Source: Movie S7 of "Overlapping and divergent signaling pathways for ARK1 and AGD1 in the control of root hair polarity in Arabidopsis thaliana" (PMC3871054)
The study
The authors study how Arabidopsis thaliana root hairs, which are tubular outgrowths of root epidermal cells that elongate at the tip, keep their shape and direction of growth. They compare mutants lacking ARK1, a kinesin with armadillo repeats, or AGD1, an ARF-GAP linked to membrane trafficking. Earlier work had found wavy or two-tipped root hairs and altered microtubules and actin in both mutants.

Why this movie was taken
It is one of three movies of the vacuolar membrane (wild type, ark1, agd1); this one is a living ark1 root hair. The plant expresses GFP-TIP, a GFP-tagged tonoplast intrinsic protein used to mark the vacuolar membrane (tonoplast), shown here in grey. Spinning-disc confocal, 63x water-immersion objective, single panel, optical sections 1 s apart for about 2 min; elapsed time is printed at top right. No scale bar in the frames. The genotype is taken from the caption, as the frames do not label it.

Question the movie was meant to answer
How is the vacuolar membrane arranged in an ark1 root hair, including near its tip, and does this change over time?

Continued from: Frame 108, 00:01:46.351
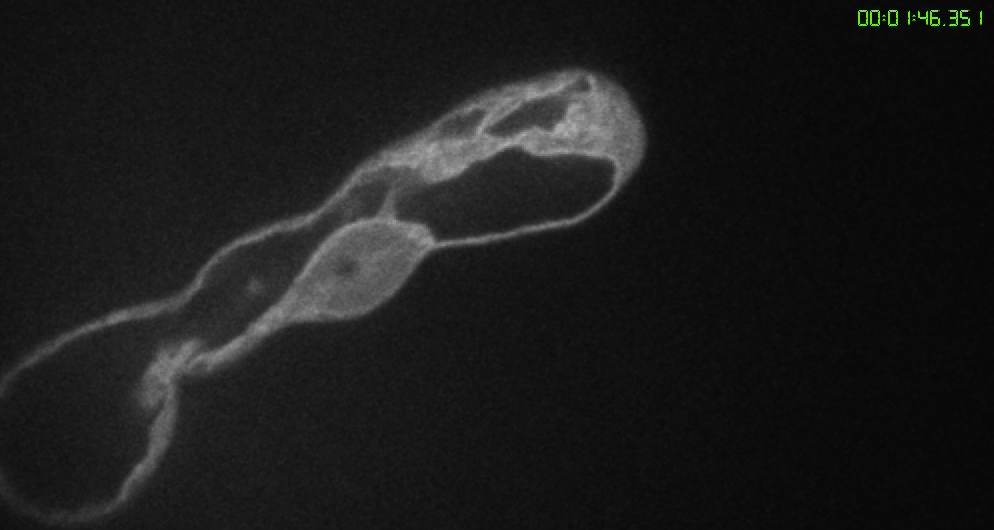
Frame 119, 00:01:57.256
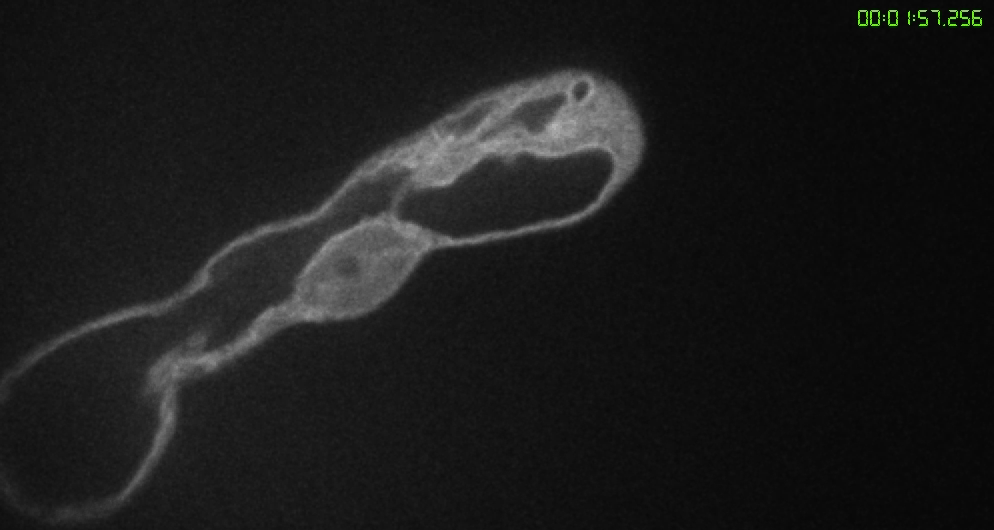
The tonoplast near the apex is dividing up the vacuolar space, at least in this plane. The narrow forward extension rounds up over several seconds into a small compartment with its own bright rim, cut off from the lumen behind it by cytoplasm. It could be a small vacuole pinched off by fission, or a tubule now seen in cross-section. The parent lumen shortens, while the compartment across the septum persists but narrows.

At the nucleus's tipward shoulder, the partition strengthens into a continuous curved boundary, giving the tip vacuole a rounded rear end. This sheet is thus more persistent than its earlier breaks suggested, though the two vacuolar spaces may still connect outside the section.

Behind the nucleus, the mid-lumen spot drifts slightly tipward, then vanishes by about 01:53. A broad, hazy mass of cytoplasm stays on the bend's rootward side and shrinks somewhat, while a short spur grows from its tipward side in the last few seconds. The layer leading to the nucleus stays thick and becomes lumpy, so some cytoplasm is probably streaming along this flank.

The nucleolus shifts tipward by a few percent of the nucleus's length in this interval, so the nucleus is probably being moved forward. The large vacuole still occupies the tip, while the dome shows no further advance in these eleven seconds.

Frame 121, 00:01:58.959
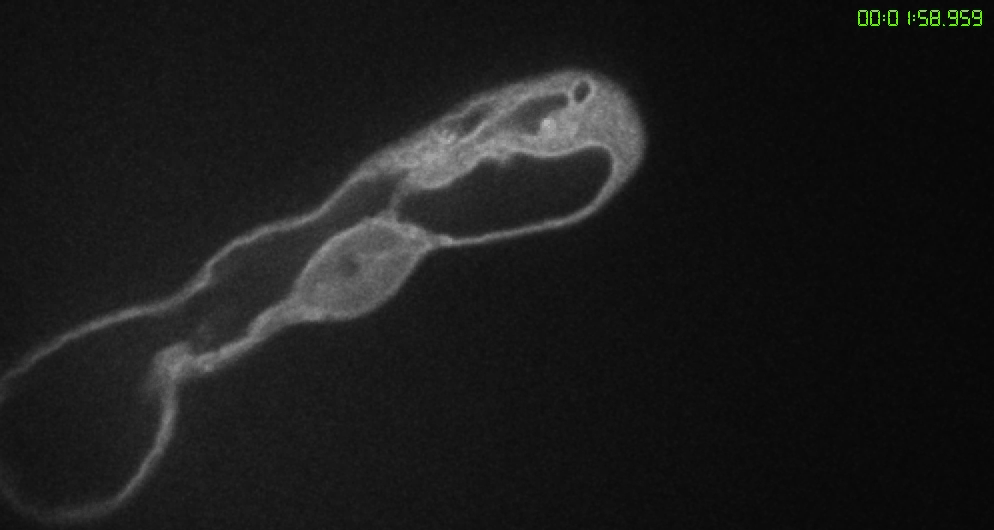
Cytoplasm at the bend rounds up within about a second. The mass already there becomes more compact as its spur loses the tipward end, which fades to a faint haze in the vacuole's lumen, so the strand has probably retracted or slipped out of the section. Actin–myosin transport probably drives this, as in the earlier pulses.

Near the apex, a bright spot of cytoplasm or folded membrane now bulges into the parent lumen, which narrows into an arch, so the tonoplast is reshaped here in under two seconds. The small rimmed compartment persists as a separate profile, though fission and a tubule cut in cross-section still cannot be told apart. The partition at the nucleus's shoulder remains but looks a little fainter.

Over the two minutes, this ark1 hair kept a large vacuole in its tip beside a constantly remodelling smaller vacuolar network, but the arrangement was not static. The large vacuole's profile shrank by about 40% as the cap thickened, the nucleolus moved tipward by about 6% of the nucleus's length, and the dome crept outward on the vacuole side by about 3% of the hair's width. The hair was therefore probably growing, slowly and to one side. A single moving section could add to these changes, and whether loss of ARK1 causes them needs the wild-type comparison.

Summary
A root hair balances a vacuole that supplies volume against a cytoplasm that carries membrane and organelles, with actin and myosin usually positioning both. In this ark1 hair, a large vacuole reached into the dome throughout, beside a lopsided cap of cytoplasm. The tonoplast in that cap remodelled constantly: a small lumen became irregular and branched by 00:33, triangular by 00:52 and compact by 01:35, then extended forward by 01:46 and lay beside a separate rimmed compartment by 01:57. Behind the nucleus, cytoplasm gathered at the bend and left in pulses, tipward at about 00:09–00:26, 01:18 and 01:35, and rootward at about 01:00, probably along transvacuolar strands and the flank. A thin partition between nucleus and opposite flank broke and re-formed, persisting from about 01:30, while cytoplasm filled in ahead of the nucleus. Beneath this fast traffic ran a slow trend: the cap thickened as the large vacuole's profile shrank by about 40%, a little over half of it in the first minute. The dome crept outward on the vacuole side by about 3% of the hair's width, and the nucleolus moved slightly tipward.

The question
The movie answers largely. The large vacuole extends into the dome from first frame to last, leaving a thin cytoplasmic layer on one side, but its border facing the cap withdraws steadily. A smaller, probably branched vacuolar network in the cap changes shape within seconds, and strands repeatedly rearrange farther back. In the companion wild-type movie, cytoplasm fills the apex and the vacuole's front stays well over one hair width behind it, while that tip advances by about 15% of its own width in two minutes. In the agd1 movie, vacuolar compartments reach almost to the apex. The wild-type tonoplast also reshapes within seconds, so the invasion of the tip, rather than the remodelling itself, sets this hair apart. Single sections cannot show whether the spaces connect. One hair per genotype, perhaps at different stages of growth, cannot prove that losing ARK1 causes this.

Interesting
1. The bend repeatedly fills and discharges cytoplasm both ways. It could be a junction of actin bundles of different orientation, since root-hair strands and cortex can carry bundles of opposite polarity (PMC3953408), or simply a constriction that slows flow. Some rounded bodies could instead be vacuolar bulbs, folds of tonoplast (PMC4411111). The repetition is clear; the mechanism is a guess. Imaging labelled actin with GFP-TIP, then applying latrunculin B or myosin inhibitors, would test it, with straight hairs as controls.

2. The cap thickens and the vacuole withdraws while the dome creeps to one side. This could be cytoplasm rebuilding at the tip as growth turns or resumes; in wild-type hairs, disrupting actin lets vacuoles into the tip (PMC3792037). The creep is steady and the opposite flank does not share it, so I am fairly sure of it, but a section drifting through the dome could contribute. Longer three-dimensional imaging with a wall marker would relate cap volume to growth direction.

3. GFP signal fills the cytoplasm and the probable nucleus. Diffuse cytoplasmic signal also appears in the wild-type and agd1 movies, so it probably comes from the marker line rather than from loss of ARK1. Cleaved, soluble GFP could explain it, as could membranes too fine to resolve. A DNA stain, photobleaching and an immunoblot for free GFP would distinguish these.

